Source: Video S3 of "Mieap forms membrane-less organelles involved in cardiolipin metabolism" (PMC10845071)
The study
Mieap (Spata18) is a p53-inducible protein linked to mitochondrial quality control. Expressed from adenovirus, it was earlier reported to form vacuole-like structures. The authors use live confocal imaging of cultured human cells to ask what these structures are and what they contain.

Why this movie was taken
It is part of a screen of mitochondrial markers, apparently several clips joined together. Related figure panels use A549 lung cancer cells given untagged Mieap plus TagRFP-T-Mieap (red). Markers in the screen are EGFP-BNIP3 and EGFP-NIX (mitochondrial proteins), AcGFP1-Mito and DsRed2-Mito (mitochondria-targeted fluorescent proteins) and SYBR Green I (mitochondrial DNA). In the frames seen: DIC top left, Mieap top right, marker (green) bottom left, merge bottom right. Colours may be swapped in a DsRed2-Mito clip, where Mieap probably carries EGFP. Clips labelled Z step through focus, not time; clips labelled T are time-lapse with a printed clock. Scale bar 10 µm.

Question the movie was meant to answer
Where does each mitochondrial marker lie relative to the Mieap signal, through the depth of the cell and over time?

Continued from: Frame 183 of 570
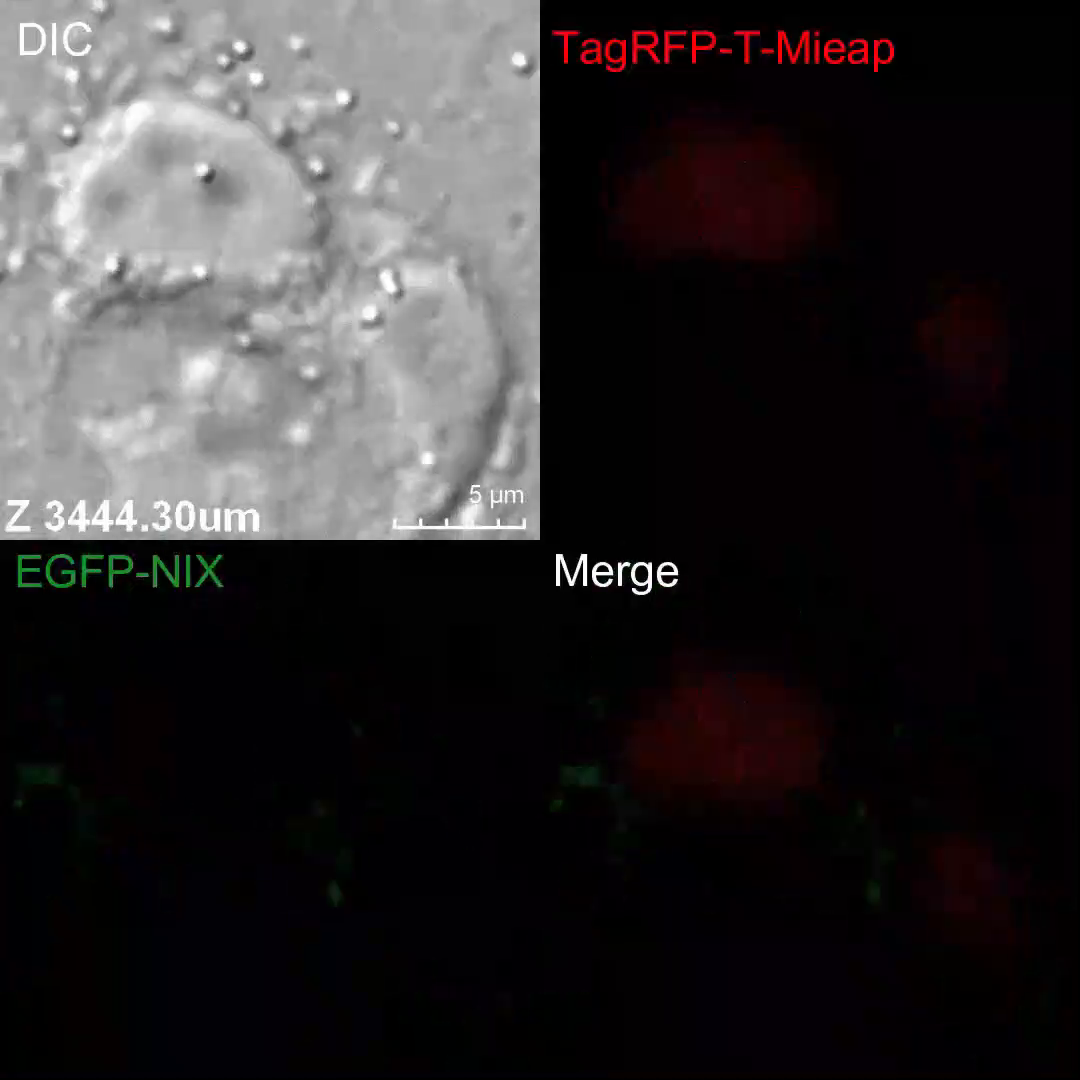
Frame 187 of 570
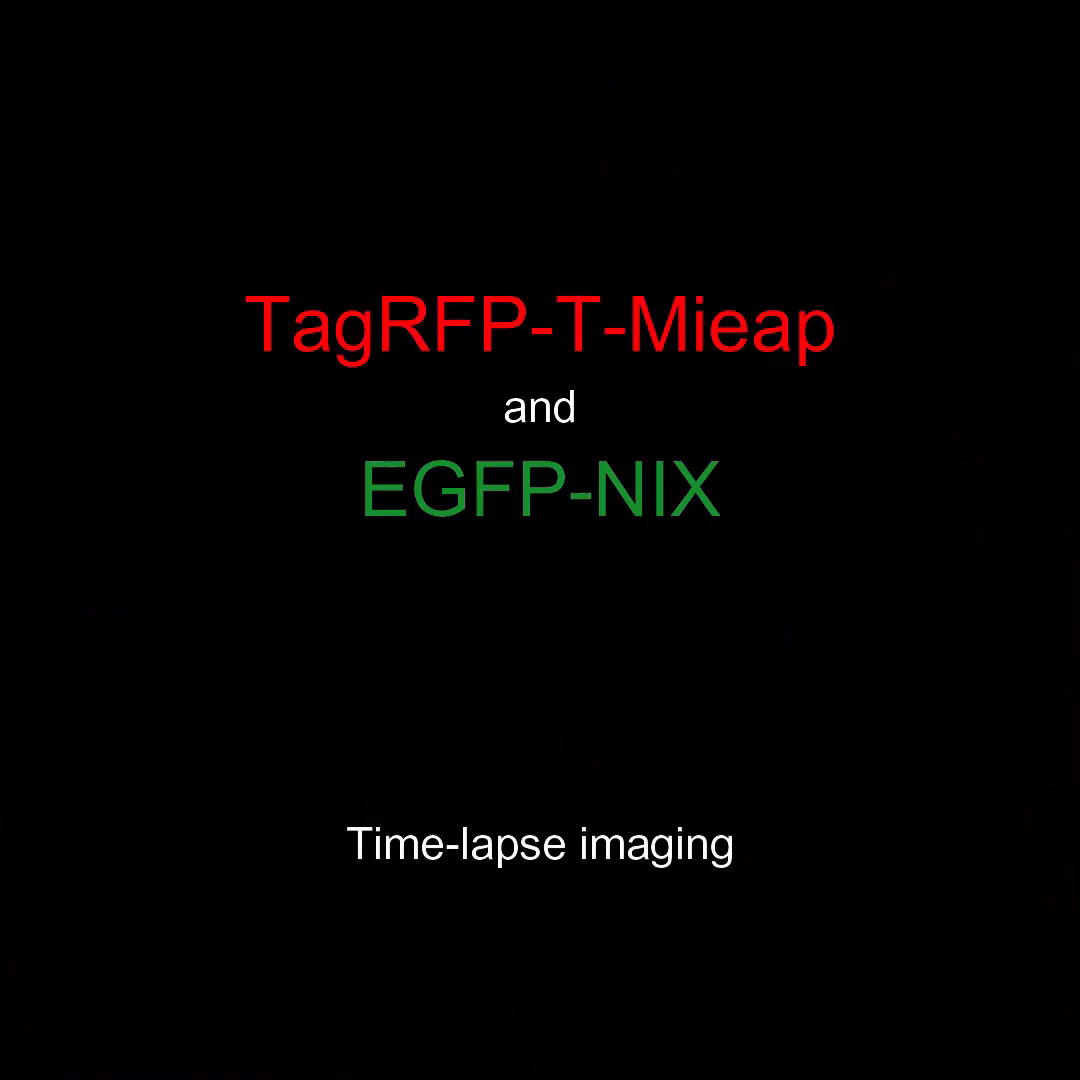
The cell shows no new event: the close-up NIX focus series ended at the last section described, and a title card introduces time-lapse imaging of Mieap with NIX. Depth has shown NIX-bearing mitochondria outside the Mieap bodies, but not whether they stay there or how long their contacts last.

The time-lapse can separate confinement from tethering best on the large body's outer side, where the ring of mitochondria is loose and they have room to leave. Turnover there would support passing contact, as on the nuclear side of the large body in the BNIP3-expressing cell. Persistence in the narrow band beside the nucleus would be less telling, because trapped mitochondria could stay without binding. The small Mieap-poor pockets offer a second test: drift or merging would favour a fluid interior, whereas a fixed pattern would again fit a viscous or gel-like one.

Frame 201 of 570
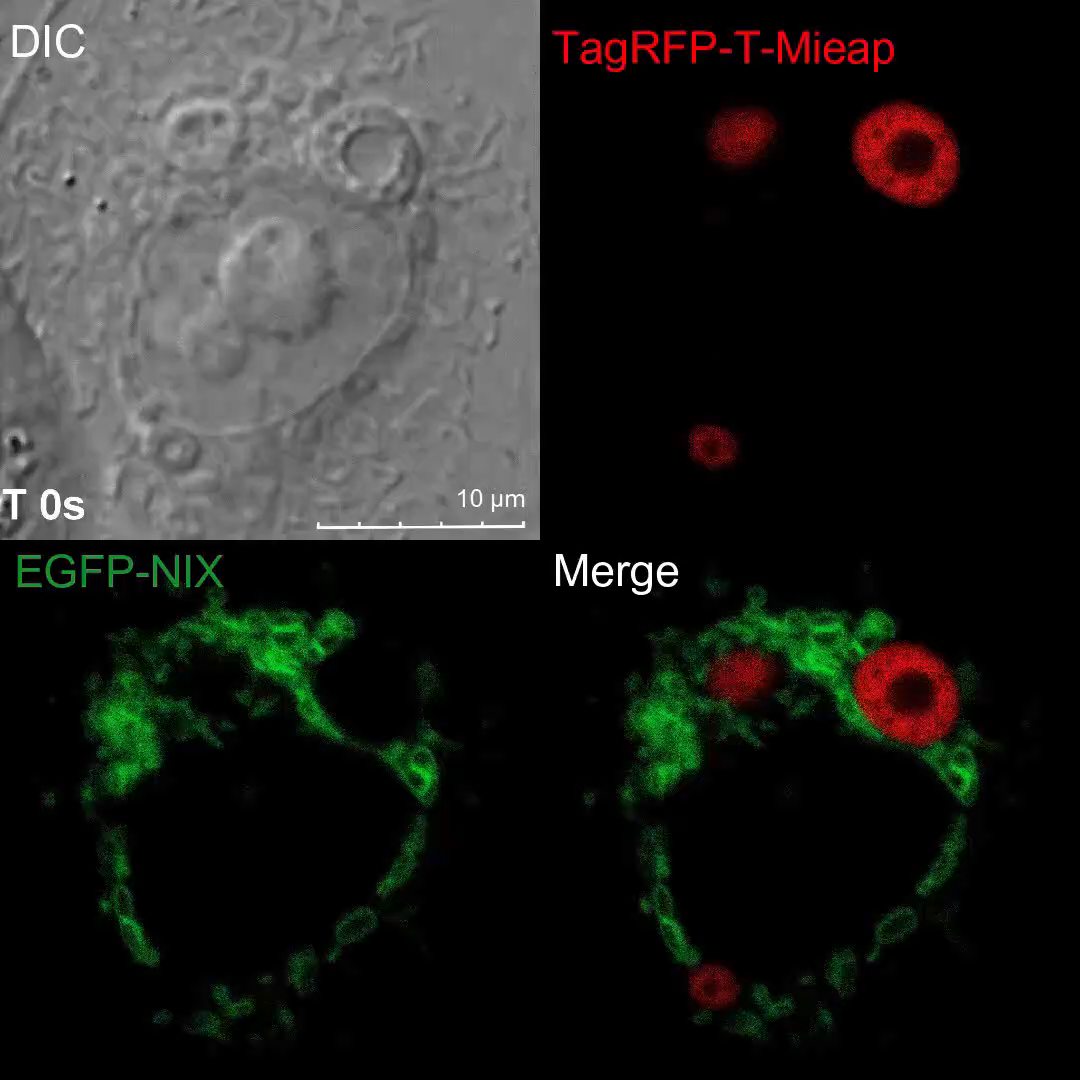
A cell expressing Mieap and NIX starts its time-lapse (T 0 s), giving a baseline but no dynamics yet. It is probably a different cell from the NIX depth series, because three smaller Mieap bodies surround its nucleus. The largest is about 5 µm wide, with a roughly 2 µm pocket that is also sharply outlined in DIC. NIX is undetectable in the Mieap phase and in the pocket.

NIX-bearing mitochondria cluster between the two larger bodies, and a thin strand follows the largest body's nuclear side, probably squeezed there. Its outer face is almost bare, so the outer-ring test I proposed won't work here. Mitochondria also line the nucleus where no Mieap body is visible, which favours perinuclear crowding over attraction to Mieap, though the close-fitting strand could still be tethered.

Thread-like structures in the outer cytoplasm in DIC lack detectable NIX. They may be mitochondria outside this plane or low in NIX, so NIX absence alone can't exclude all mitochondrial material.

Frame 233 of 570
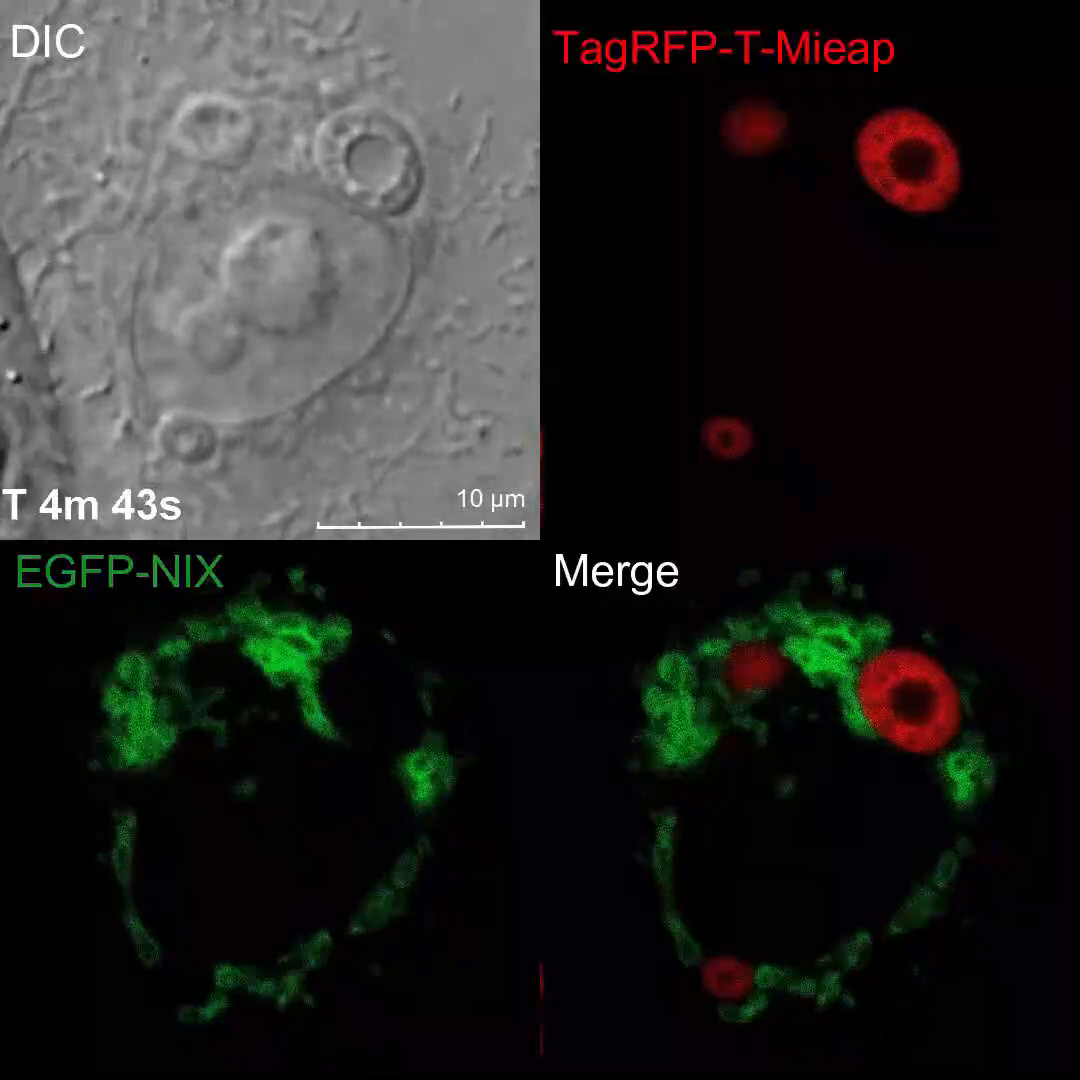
NIX-bearing mitochondria shift around the nucleus over 4 min 43 s, while the Mieap bodies stay largely unchanged. The thin strand along the largest body's nuclear face is continuous but thinning through 32 s, is barely detectable at its middle by 45 s, is lost there by 1 min 30 s, and stays interrupted; a short stub and a cluster remain at either side. The mitochondrion may have retracted, divided or left this plane. A slight focus shift is plausible, since the neighbouring Mieap body looks fainter and narrower. Even so, the lost contact weakens the case for stable tethering along this stretch, as in the BNIP3-expressing cell.

On the body's outer flank, NIX signal extends along the surface from about 1 min 30 s, peaks near 2 min, and is back to its starting level by about 4 min, probably a passing contact, though focus could contribute. The cluster between the two larger bodies persists, so local confinement or attachment there remains possible.

The largest body keeps its size and its single roughly 2 µm pocket, which fits a stable compartment but says little about fluidity, because no other large pocket is available to merge with it. NIX remains undetectable inside the Mieap phase and pocket in this plane.

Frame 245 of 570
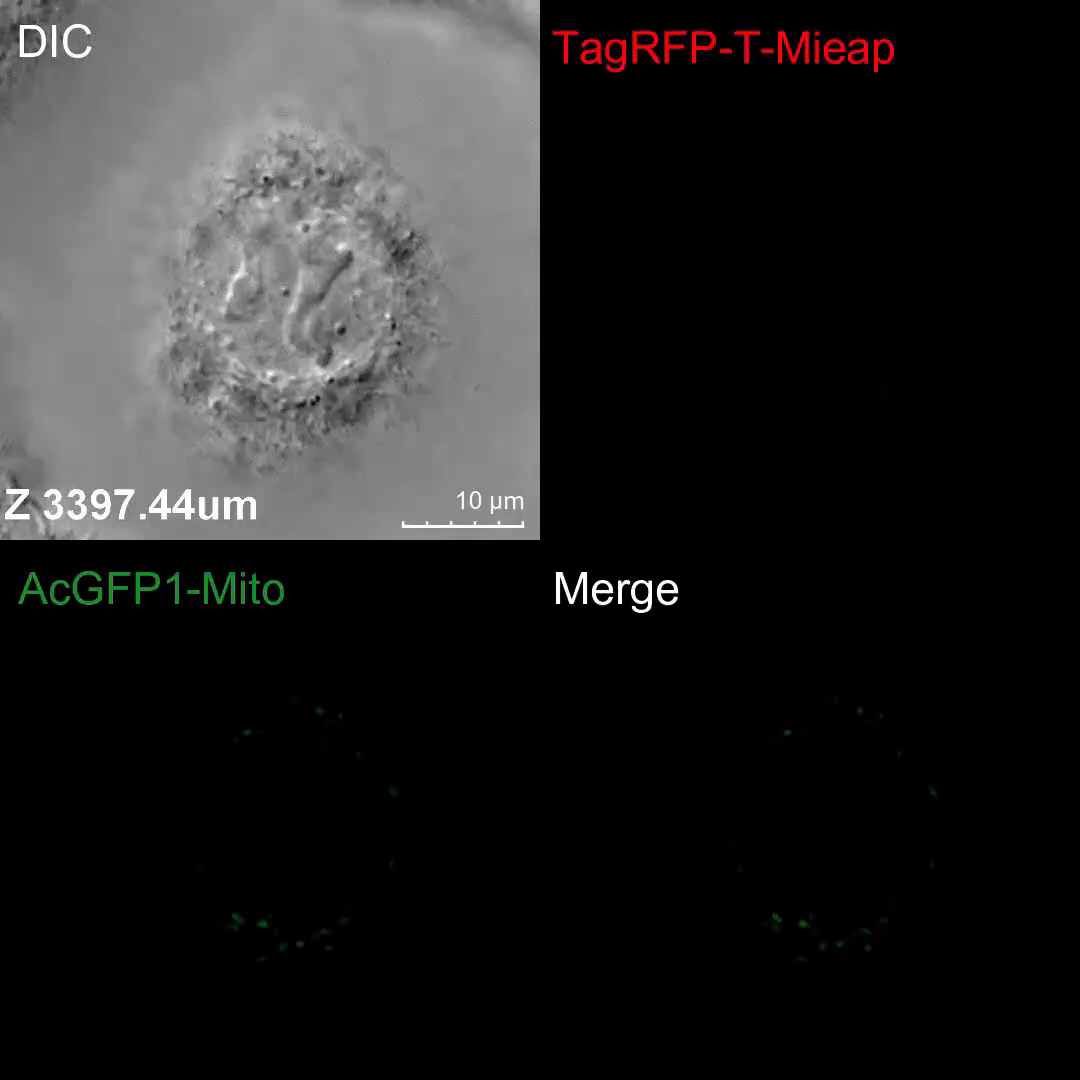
A different cell, making Mieap with AcGFP1-Mito, starts its focus series at a plane with almost no fluorescence in focus; the NIX time-lapse ended at 4 min 43 s with nothing further to report. AcGFP1-Mito is known to be imported into the mitochondrial matrix, so the test moves from the outer membrane to the mitochondrial interior. If Mieap bodies exclude whole mitochondria, the matrix marker should stay outside too; signal inside would suggest that matrix material enters without BNIP3 or NIX.

The matrix marker appears only as faint puncta, mostly under 1 µm, in the granular cytoplasm around a nucleus with elongated, nucleolus-like structures. They are probably the tips of mitochondria that extend into other planes. Mieap is undetectable, and DIC shows no clear large round body. Because the surrounding cell margin is blurred, this plane probably lies above the spread base. Missing Mieap therefore says nothing yet about whether this cell forms bodies, or whether they exclude matrix.

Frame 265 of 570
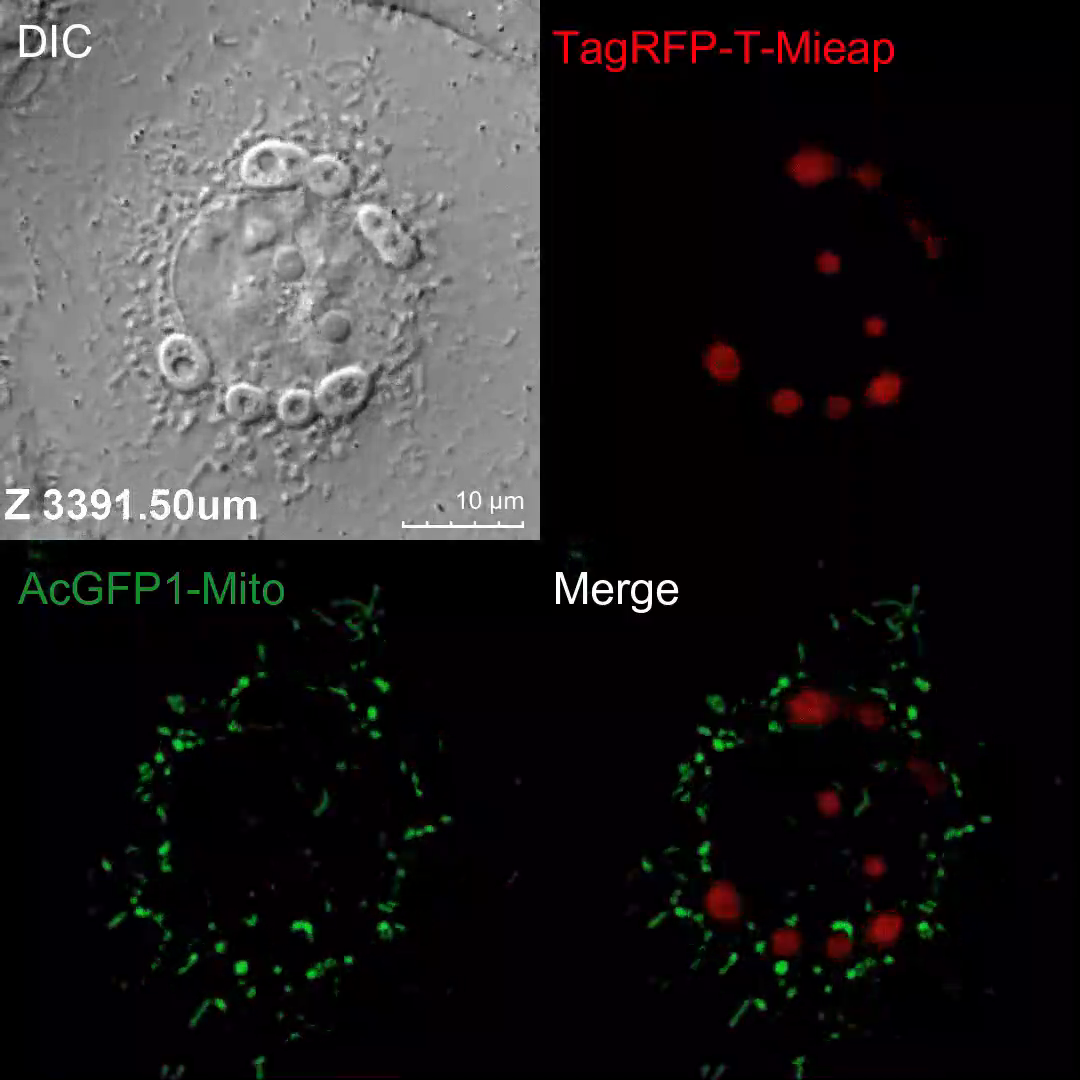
Matrix-labelled mitochondria surround the Mieap bodies without visibly entering them, extending the outer-membrane result to the mitochondrial interior. Over about 6 µm of depth, this cell reveals a chain of Mieap bodies, about 2.5–5.5 µm long, around its nucleus. AcGFP1-Mito marks short mitochondria, solid here rather than hollow, as expected for a matrix protein. They pack the surrounding cytoplasm and locally abut the bodies, but the marker is undetectable in the Mieap phase and pockets. This argues against bulk matrix uptake, though quenched, degraded or untagged material could be missed.

Most bodies have one pocket, while some elongated ones have two. The pockets open in the middle planes and are filled over by Mieap here, supporting enclosed droplets. The largest body touches its neighbour through a narrow waist, which could be fusion in progress or stable adhesion.

Two further Mieap bodies of about 2 µm appear within the nuclear outline only near the base. Mitochondria appear there too, so these bodies probably lie in cytoplasm beneath the nucleus.

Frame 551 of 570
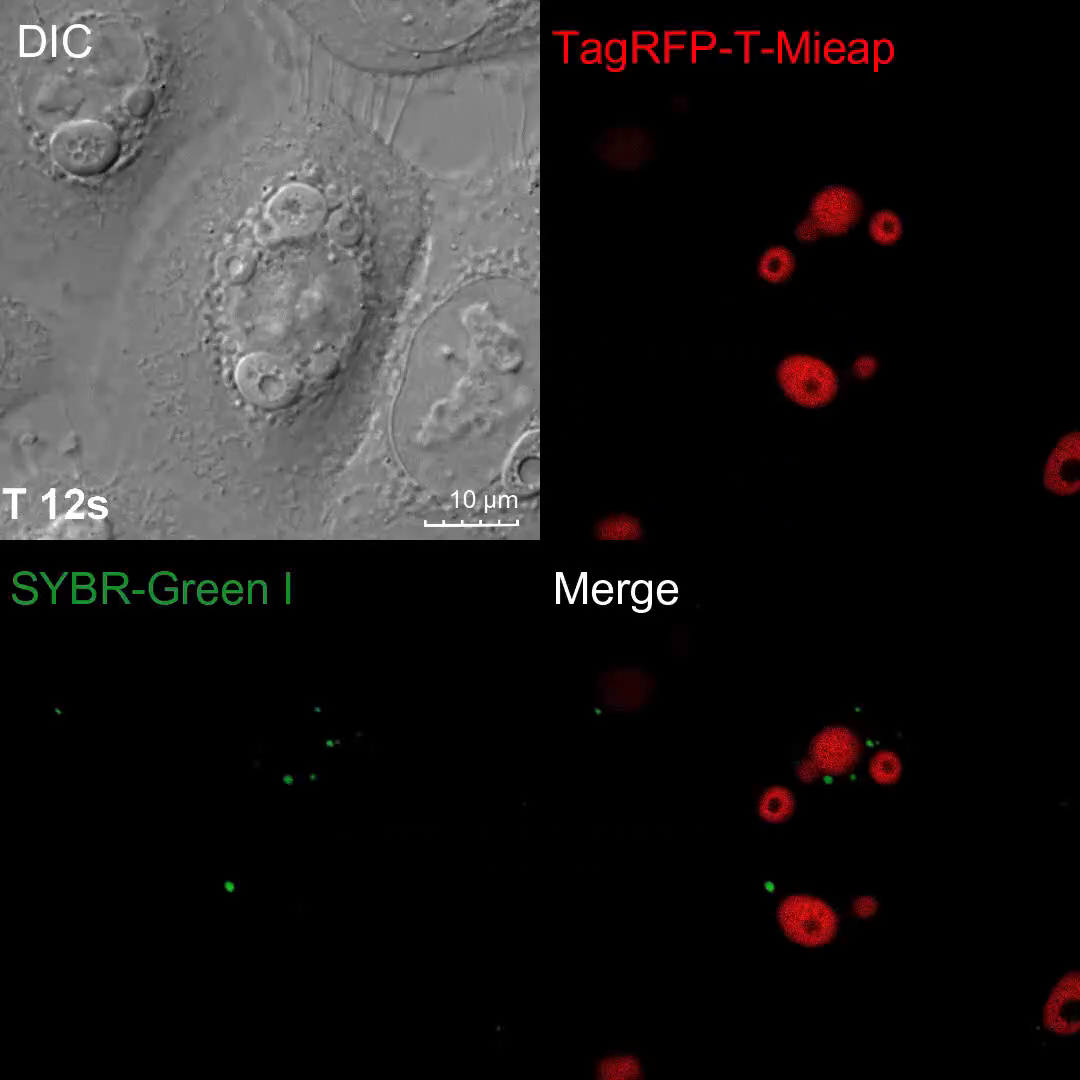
The cells keep matrix proteins and detectable mitochondrial DNA outside the Mieap bodies in every clip since the last note. In the AcGFP1-Mito cell, matrix label stays out of the Mieap phase and pockets to 3 min 13 s, and the two touching bodies remain joined at a waist without rounding up. A second matrix marker, DsRed2-Mito with EGFP-Mieap in another cell, agrees over 7.5 µm of depth and to 6 min 33 s, so the exclusion doesn't depend on which fluorescent protein is used. There too a small lobe stays attached to a large body.

In a further cell, SYBR Green I marks a few puncta up to about 1 µm, probably nucleoids, in the perinuclear cytoplasm. Through about 10 µm of depth and now at T 12 s, some abut the bodies but none is evident inside. This is weaker evidence: a human cell holds several hundred nucleoids (PMC5595809), so most are dim or missed. The largest puncta could be clustered nucleoids, as in the swollen mitochondria of A549 cells (PMC7993880), or dye aggregates. The nucleus is also unlabelled, so the dye might not reach DNA inside a dense body.

Mieap fills bodies of about 3–7 µm, several with one central pocket. The fainter lobe on the upper body is cut near its edge here; the depth series shows it bright, with its own pocket and broadly joined, so the two are fusing or adhering.

